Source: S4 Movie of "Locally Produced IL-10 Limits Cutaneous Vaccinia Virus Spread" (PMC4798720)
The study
The authors infect the ear skin of mice with recombinant vaccinia virus (rVV) using a bifurcated needle, and study which cells make the cytokine IL-10 there, where they are, and what IL-10 does during infection.

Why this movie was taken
To follow IL-10-expressing cells in living skin alongside virus-specific T cells in the same field. Intravital multiphoton imaging of the ear of an anaesthetised IL-10gfp reporter (TIGER) mouse, day 6 after infection. Green: IL-10gfp+ cells (hairs also autofluoresce green). Red: transferred dsRed+ OT-I CD8+ T cells, specific for the SIINFEKL peptide encoded by the virus and without the GFP reporter. Magenta (pseudocolour): BFP from virus-infected cells. Blue: collagen (dermis), second harmonic signal. The frame label names the virus rVV-BFP-ub-SIINFEKL; the caption also says VV-NP-S-BFP. Single panel, maximum intensity projections of z-stacks; printed clock 00:00 to 2:00:00 (2 h), 41 frames, so about 3 min apart if evenly spaced. Scale bar 10 µm.

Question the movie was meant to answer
How do IL-10gfp+ cells and OT-I T cells behave in and around an area of infected cells over two hours?

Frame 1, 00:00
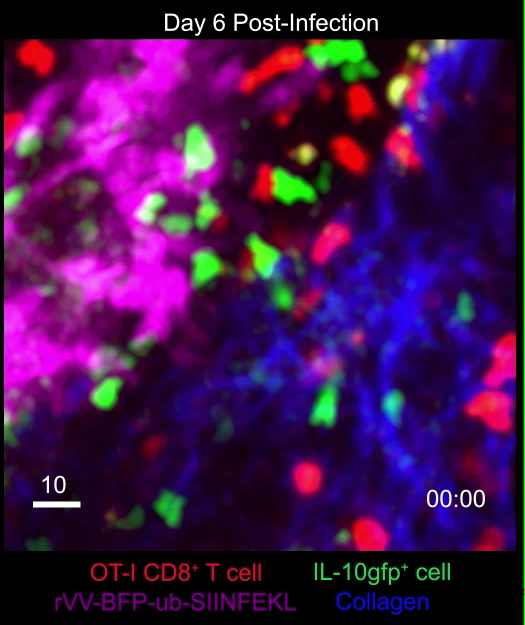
By day 6, the skin holds an established patch of vaccinia-infected cells, and immune effectors and potential regulators already share its edge. BFP made during infection marks a broad, nearly continuous area bordered by collagen-rich dermis, probably merged infected keratinocytes and other cells, since this needle route infects both epidermis and dermis [PMC10552530]. Infected cells should present SIINFEKL on MHC class I. OT-I CD8+ T cells recognise that complex and, in other work, respond by killing or by releasing cytokines such as IFN-γ. IL-10 generally restrains inflammation, limiting tissue damage at a possible cost to viral clearance.

The reporter shows which host cells express IL-10, not how much they secrete. The study's companion movies call these cells T cells, some CD8+; resident myeloid cells also express an IL-10 reporter in vaccinia-infected ear at day 5 [PMC10975054]. IL-10gfp+ cells, many irregular or tapered and roughly 5–10 µm across, lie within the BFP+ area and cluster along its margin, with fewer in the dermis. Most bright OT-I cells lie outside the densest infection, several elongated as if migrating; one sits in a BFP-poor area on the patch's far side from the dermis. One abuts an IL-10gfp+ cell near the margin, but a depth projection cannot prove contact.

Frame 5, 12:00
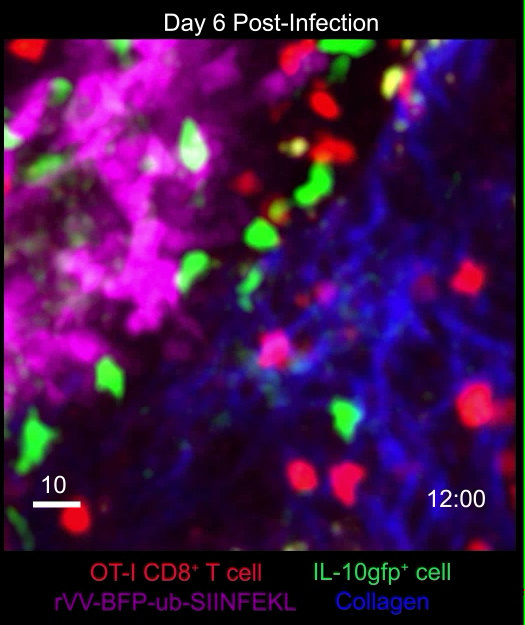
IL-10-expressing cells are actively patrolling the infected skin, most of them without leaving the margin. Over 12 min, three IL-10gfp+ cells at the edge of the BFP+ area reshape and extend processes but stay within about a cell length, while one that was inside the patch probably crawls about 15 µm out of it between 9 and 12 min. In the dermis, another appears to travel at roughly 5 µm/min past OT-I cells and out of view. Such fast shape changes imply actin-driven crawling, a speed that would suit T cells; local retention could reflect adhesion or chemokines.

OT-I behaviour also differs by place. One crosses about 29 µm of collagen in 9 min, then pauses, whereas two near the margin mostly wobble in place, possibly because they are sensing antigen. The OT-I cell that abutted an IL-10gfp+ cell separates by 6 min, and that IL-10gfp+ cell then extends to another OT-I cell. Contacts, if real in depth, are therefore brief. No OT-I cell clearly enters dense infection, and the BFP+ area is essentially unchanged.

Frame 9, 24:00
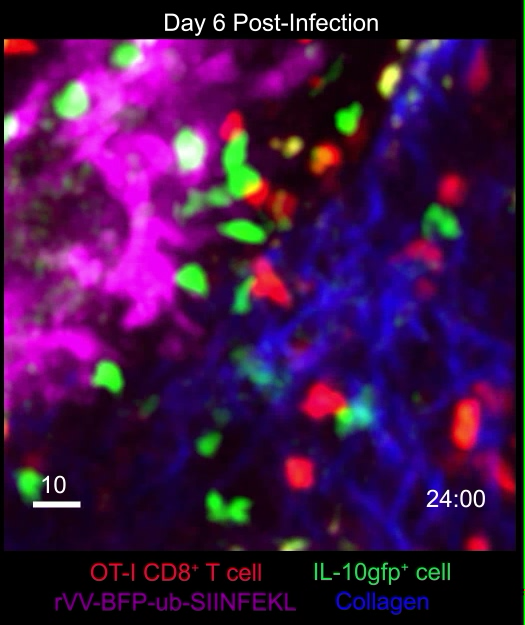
IL-10-expressing cells and OT-I T cells are now meeting repeatedly at the infection margin, and some encounters outlast the brief contacts noted earlier. One IL-10gfp+ cell overlaps a nearly stationary OT-I cell at 15:00 and 18:00, then moves off into the dermis-side space by 24:00. Closer to the infected patch, newly visible IL-10gfp+ cells gather around another OT-I cell from 18:00 and still overlap it at 24:00. Because OT-I cells lack the reporter, the double signal means overlap in the projection, not T cells switching on IL-10.

IL-10gfp+ cells could hold such pairs by presenting antigen only if some are infected or are myeloid; if most are T cells, shared chemokine cues or crowding are likelier. In the dermis, an OT-I cell crawls about 15 µm to an IL-10gfp+ cell that has barely moved. Several margin IL-10gfp+ cells remain in place while reshaping, and others appear within the patch, so retention and traffic coexist. The BFP+ area keeps its general outline, and OT-I cells still do not clearly enter its densest part.

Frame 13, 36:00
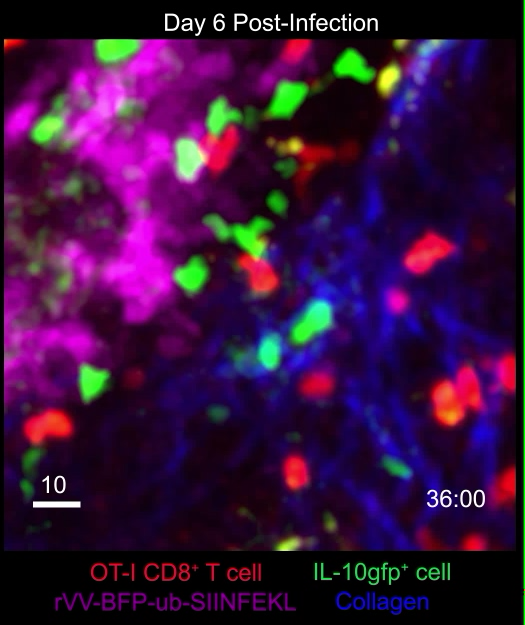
The infection margin is holding some cells while letting others through, so its immune clusters are turning over. Two IL-10gfp+ cells bordering the patch, and one overlapping BFP, barely move while reshaping. An OT-I cell just outside also stays put for 12 min as IL-10gfp+ neighbours change around it. Antigen sensing or adhesion could arrest this T cell, though local crowding might too. The tighter cluster nearby loosens by 33:00, and at 36:00 an OT-I cell, probably from that group, abuts the stationary BFP-overlapping cell. That overlap could mean infection, uptake of infected material or simply different depths.

Deeper, an OT-I cell overlaps an IL-10gfp+ cell completely at 30:00, but by 33:00 only the OT-I signal remains, supporting a passing encounter. Two IL-10gfp+ cells now occupy the collagen-rich dermis, while an OT-I cell moves about 9 µm along the lower patch edge. BFP brightness fluctuates between frames, so its dimmer appearance does not show viral clearance.

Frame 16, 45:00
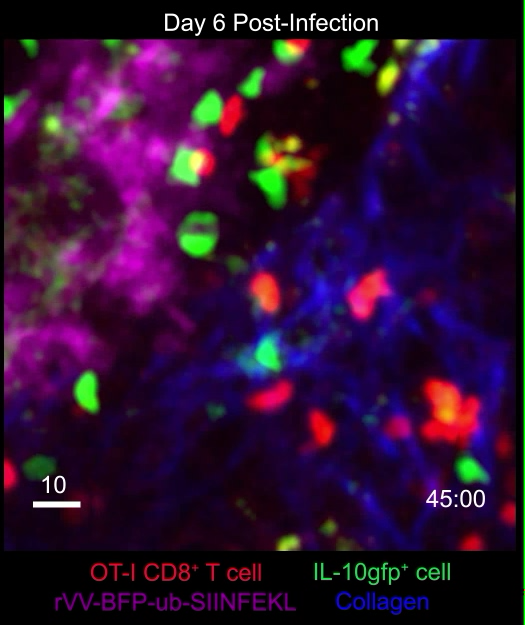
OT-I cells at the margin now hold encounters that outlast some of their IL-10-expressing partners. One OT-I signal stays beside or over the stationary BFP-overlapping IL-10gfp+ cell for all 9 min, rounding by 42:00, as expected if antigen recognition arrests a T cell; a second OT-I cell becomes distinct beside neighbouring IL-10gfp+ cells, so the earlier single profile may have been two overlapping cells. The other margin OT-I cell shifts only a few micrometres while its IL-10gfp+ neighbour crawls about 15 µm away, so that partner alone is not what holds it.

Two other IL-10gfp+ cells converge into a rounded pair by 45:00, perhaps adhering to each other or around an unlabelled cell, or merely stacked in depth.

In the dermis, an OT-I cell moves about 15 µm toward the infection, pausing before a final 10 µm in 3 min, while other OT-I cells bunch together. One dermal IL-10gfp+ cell leaves view as another stays. The infected area keeps its outline, and OT-I cells still do not enter its core.

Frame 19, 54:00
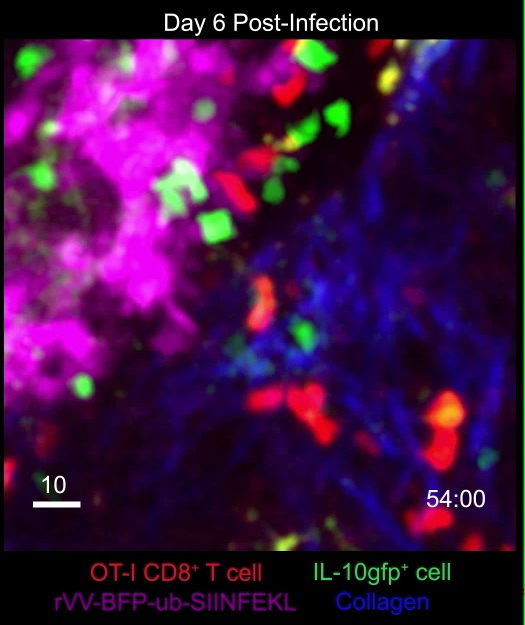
OT-I cells are releasing their margin partners and moving on, so even the longer arrests are temporary. The OT-I cell beside the BFP-overlapping IL-10gfp+ cell stays rounded at 48:00, becomes lobed at 51:00, and by 54:00 has elongated and separated, having moved about 10 µm. Assuming it is the same cell, the encounter lasted roughly 15 min; it may have stopped receiving antigen signal, or its neighbours may have displaced it. The IL-10gfp+ cell stays, extending processes as another BFP-overlapping one joins it.

The earlier rounded "pair" condenses into one compact body, so it was a brief pairing or a single reshaping cell. Small double-signal spots in the nearby cluster stay fixed as cells pass, suggesting autofluorescence rather than T-cell overlap.

In the dermis, one OT-I cell crawls about 26 µm, slowing as it reaches a nearly stationary OT-I cell, while the former bunch disperses. BFP brightens abruptly across an unchanged outline, which is no evidence of viral spread.

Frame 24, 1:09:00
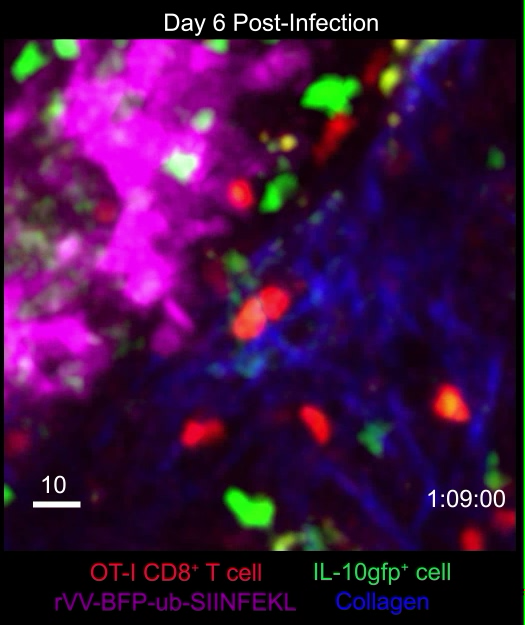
Arrest and rapid migration now coexist within both cell types. The OT-I cell I described as moving on has instead re-arrested outside the patch, staying within about 2 µm and rounding while IL-10gfp+ neighbours change around it. Renewed antigen recognition could hold it, though confinement is possible. Of its former partners, one BFP-overlapping IL-10gfp+ cell withdraws its processes and compacts at the edge, while the other appears to move dermis-ward.

In the dermis, an IL-10gfp+ cell, probably the one that had lingered, elongates and crawls about 35–40 µm in 9 min, passing OT-I cells without stopping, then slows. So proximity alone does not bind these cells together. One of those OT-I cells barely moves, whereas another crawls toward the margin and meets a stationary OT-I cell, covering about 12 µm in the final 3 min.

Along the upper margin, IL-10gfp+ cells congregate, with only a fleeting OT-I overlap at 1:03:00. The infected area keeps its outline; a faint OT-I signal in a BFP-poor gap is too uncertain to count as entry.

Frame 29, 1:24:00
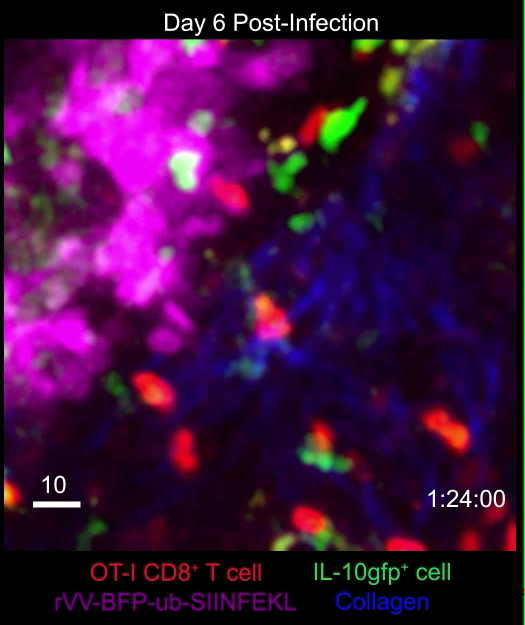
IL-10-expressing cells now form both lasting and fleeting pairings with OT-I cells, and some close the distance themselves. At the upper margin, an OT-I cell stays beside or over what is probably the same IL-10gfp+ cell for all 15 min, even as both shift several micrometres, so adhesion or antigen presentation may couple them. In the dermis, the IL-10gfp+ cell that earlier passed OT-I cells without stopping, if it is the same one, lingers, then covers about 12 µm in 3 min to a nearly stationary OT-I cell and remains overlapping it at 1:24:00. By contrast, IL-10gfp+ cells flank another slow OT-I cell at 1:12–1:15 but leave by 1:18, again showing that proximity is not enough.

The re-arrested OT-I cell elongates by 1:18, shifts about 3 µm dermis-ward and returns by 1:24, so it probes without advancing. Farther along the margin, another OT-I cell leaves a neighbour and advances about 12 µm to the patch's lower edge. A faint OT-I signal shifts about 9 µm through a BFP-poor gap within the patch between 1:09 and 1:15, so a T cell may be moving inside or beneath the lesion. BFP keeps its outline, and no OT-I cell clearly enters the dense core.

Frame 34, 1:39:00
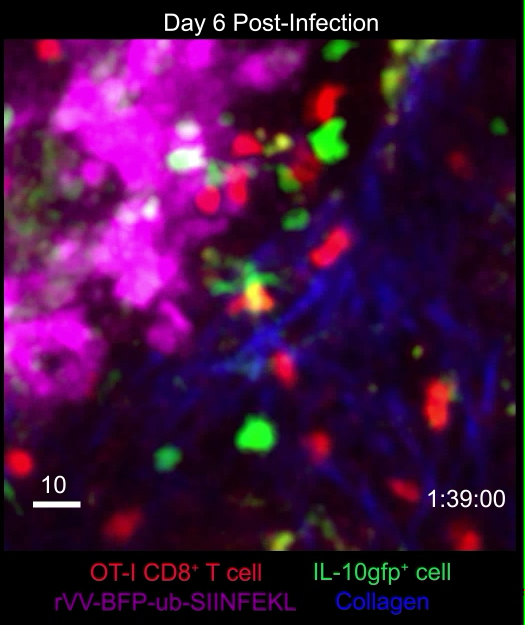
OT-I cells are now accumulating at the infected edge, and one may be reaching it from inside the patch. The re-arrested OT-I cell hardly moves from 1:27, and two more appear beside it by 1:36; all three persist at 1:39, one overlapping weak BFP. A faint OT-I signal about 10 µm inside the BFP+ area at 1:30 shifts toward the margin at 1:33 and brightens where that BFP-overlapping cell then sits, as if it crawled out of, or up from beneath, infected tissue. Local antigen or chemokines could hold all three. Another reaches the patch's lower edge at 1:30 but is gone by 1:33, possibly leaving the imaged volume.

At the upper margin, an IL-10gfp+ cell stays within a few micrometres while its long-term OT-I partner slides around it and a second OT-I cell arrives. Near the collagen boundary, one OT-I profile resolves into two; one departs, and a mobile IL-10gfp+ cell moves about 9 µm onto the other by 1:39. A dim curved signal there stays nearly fixed, so it is probably autofluorescence or a sessile cell and exaggerates any branching.

The dermal pairing noted at 1:24 ends by 1:27. A bright IL-10gfp+ cell then visits that stationary OT-I cell around 1:33–1:36 and crawls away, so the T cell's arrest does not depend on continuous contact with it.

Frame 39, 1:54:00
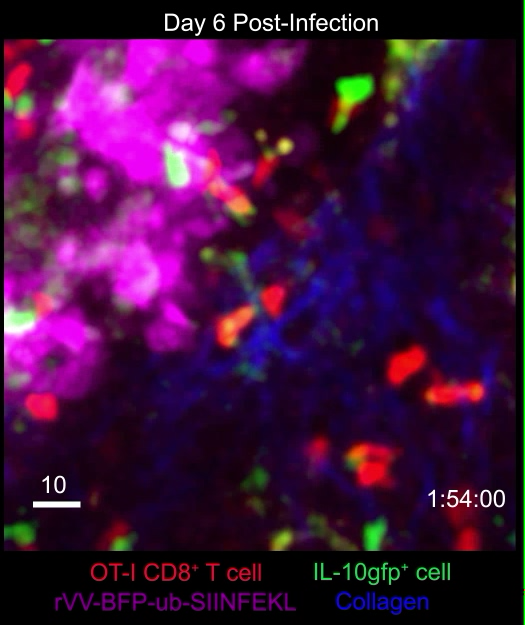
Some pairings are now strong enough to survive movement. At the upper margin, an IL-10gfp+ cell elongates by 1:48 and crawls about 7 µm by 1:54, while an OT-I cell stays overlapped with its trailing end. Moving together favours adhesion over chance stacking, though the T cell could simply be following. At the collagen boundary the pairing fails: the IL-10gfp+ cell steps off its OT-I partner by 1:42, and the OT-I cell shifts about 7 µm beside the dim fixed signal.

At the infected edge, the two closest OT-I cells hold position, and an IL-10gfp+ cell overlaps them from 1:48. The OT-I signal there thins and stretches by 1:54, perhaps as cells probe infected tissue or change depth.

Traffic continues in the dermis. One OT-I cell leaves the boundary, crawls about 27 µm away from infection between 1:45 and 1:51, then slows beside a stationary OT-I cell. Two IL-10gfp+ cells take another route, one covering about 28 µm in 6 min at a nearly constant distance from the patch's lower border, so the two cell types need not share a cue. OT-I and IL-10gfp+ cells also gather in the BFP-poor area on the patch's far side from the dermis. An OT-I signal beside an IL-10gfp+ cell between BFP+ lobes at 1:54 hints at entry, but depth is unresolved.

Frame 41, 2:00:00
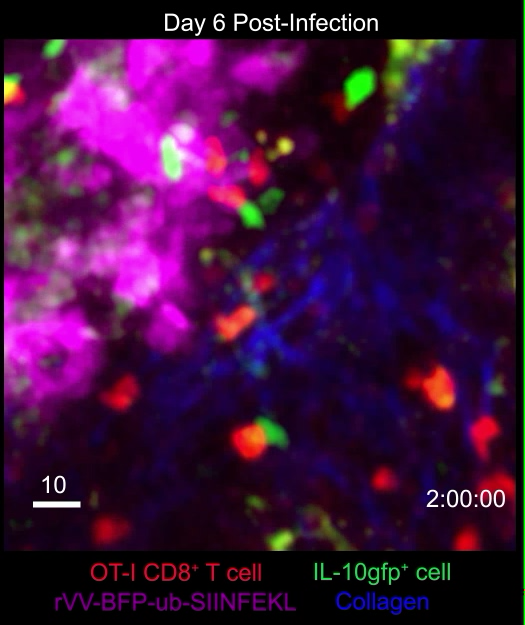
IL-10-expressing cells and OT-I cells are still exchanging partners as the movie ends, leaving a dynamic immune border around persistent infection. At the upper margin, the travelling IL-10gfp+ cell rounds up while its OT-I partner dims and loses most of its overlap, so their adhesion may be loosening or the T cell may be changing depth. At the infected edge, three OT-I cells remain, one overlapping BFP about 4 µm inside the patch's outer edge, as the overlapping IL-10gfp+ cell becomes distinct just dermis-ward by 1:57, again suggesting that infected tissue holds these T cells more than that partner does.

On the patch's far side, an OT-I cell and an IL-10gfp+ cell overlap at 1:57 and 2:00, so encounters are not confined to the dermal border. In the dermis, the cluster disperses by 1:57, and by 2:00 an IL-10gfp+ cell caps a rounded OT-I cell, possibly a new contact. Another OT-I cell appears to crawl about 17 µm along and away from the patch's lower edge. The possible entry between BFP+ lobes vanishes by 1:57, so it was at most transient. BFP keeps its outline; the movie shows repeated encounters, but not IL-10 signalling, killing or viral clearance.

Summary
Vaccinia-infected skin presents viral antigen to CD8+ T cells, while IL-10, as known from other work, can restrain inflammation, for example when antiviral effector T cells make it in infected lung [PMC3150291]. At 00:00, IL-10gfp+ cells already lie within and along a BFP+ infected patch, and most OT-I cells lie outside its densest part.

Both cell types alternate between crawling and pausing. Several IL-10gfp+ cells reshape in place at the margin, whereas a dermal one crawls about 39 µm in 9 min (57:00–1:06). Most encounters are brief, but one margin overlap lasts roughly 15 min, ending by 54:00, and an upper-margin pair persists across 1:12–1:24 and probably beyond. By 1:54 an OT-I cell moves with an IL-10gfp+ cell, favouring adhesion, before that pairing loosens by 2:00.

Three OT-I cells gather at the infected edge by 1:36–1:39, one probably arriving from within or beneath the patch (1:30–1:36), and three are there at 2:00 as IL-10gfp+ neighbours change. Antigen may hold them. The BFP+ area keeps its general outline, with neither spread nor clearance evident; its brightness jumps between frames are not biological evidence.

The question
The movie answers this partly. It clearly shows motile IL-10gfp+ cells within the patch, at its margin and in dermis, repeatedly meeting and leaving OT-I cells (36:00, 54:00, 1:39, 2:00). OT-I cells crawl in dermis, slow or arrest at the margin and accumulate at one site late (1:39, 2:00). Few OT-I signals overlap dense BFP: faint ones shift through a BFP-poor gap (1:09–1:15) and outward through the patch (1:30–1:36), and OT-I cells also appear on its far side from the dermis late (1:36–2:00). Some pairings persist, but many are passing.

Depth projection leaves contact, infection of IL-10gfp+ cells and T-cell entry unproven. One field cannot establish typical behaviour, and nothing here reports IL-10 secretion, T-cell signalling or killing. A companion wide-field movie does show IL-10gfp+ cells concentrated along the infected border.

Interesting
1. OT-I cells stop at the edge and are rarely seen over dense infection, where IL-10gfp+ cells are found more often. Tissue structure, lack of guidance cues or antigen-bearing cells at the border could explain this. I am moderately sure of the pattern and unsure of the cause. Three-dimensional tracking, with antigen-negative virus or non-specific T cells as controls, would test it.

2. A dermal site 55–60 µm from the BFP+ patch holds OT-I signal at 36:00, 54:00, 1:39 and 2:00, although cell identity across frames is uncertain. Unlabelled antigen-presenting cells or a vascular niche could retain T cells there, but a companion movie of skin without BFP+ cells also shows many dermal OT-I cells, so local antigen need not be the reason. Vessel and dendritic-cell labels, calcium reporters and MHC class I blockade could distinguish these.

3. IL-10gfp+ cells range from retained, BFP-overlapping cells to fast dermal crawlers. The study's companion movies call them T cells, some CD8+, yet resident myeloid cells also express an IL-10 reporter in vaccinia-infected ear at day 5 [PMC10975054], so they could be different cell types or one type in different states. I am confident of the range, not its explanation. Lineage reporters with tracking, plus sorting BFP+ IL-10gfp+ cells to test infection versus uptake, would help.

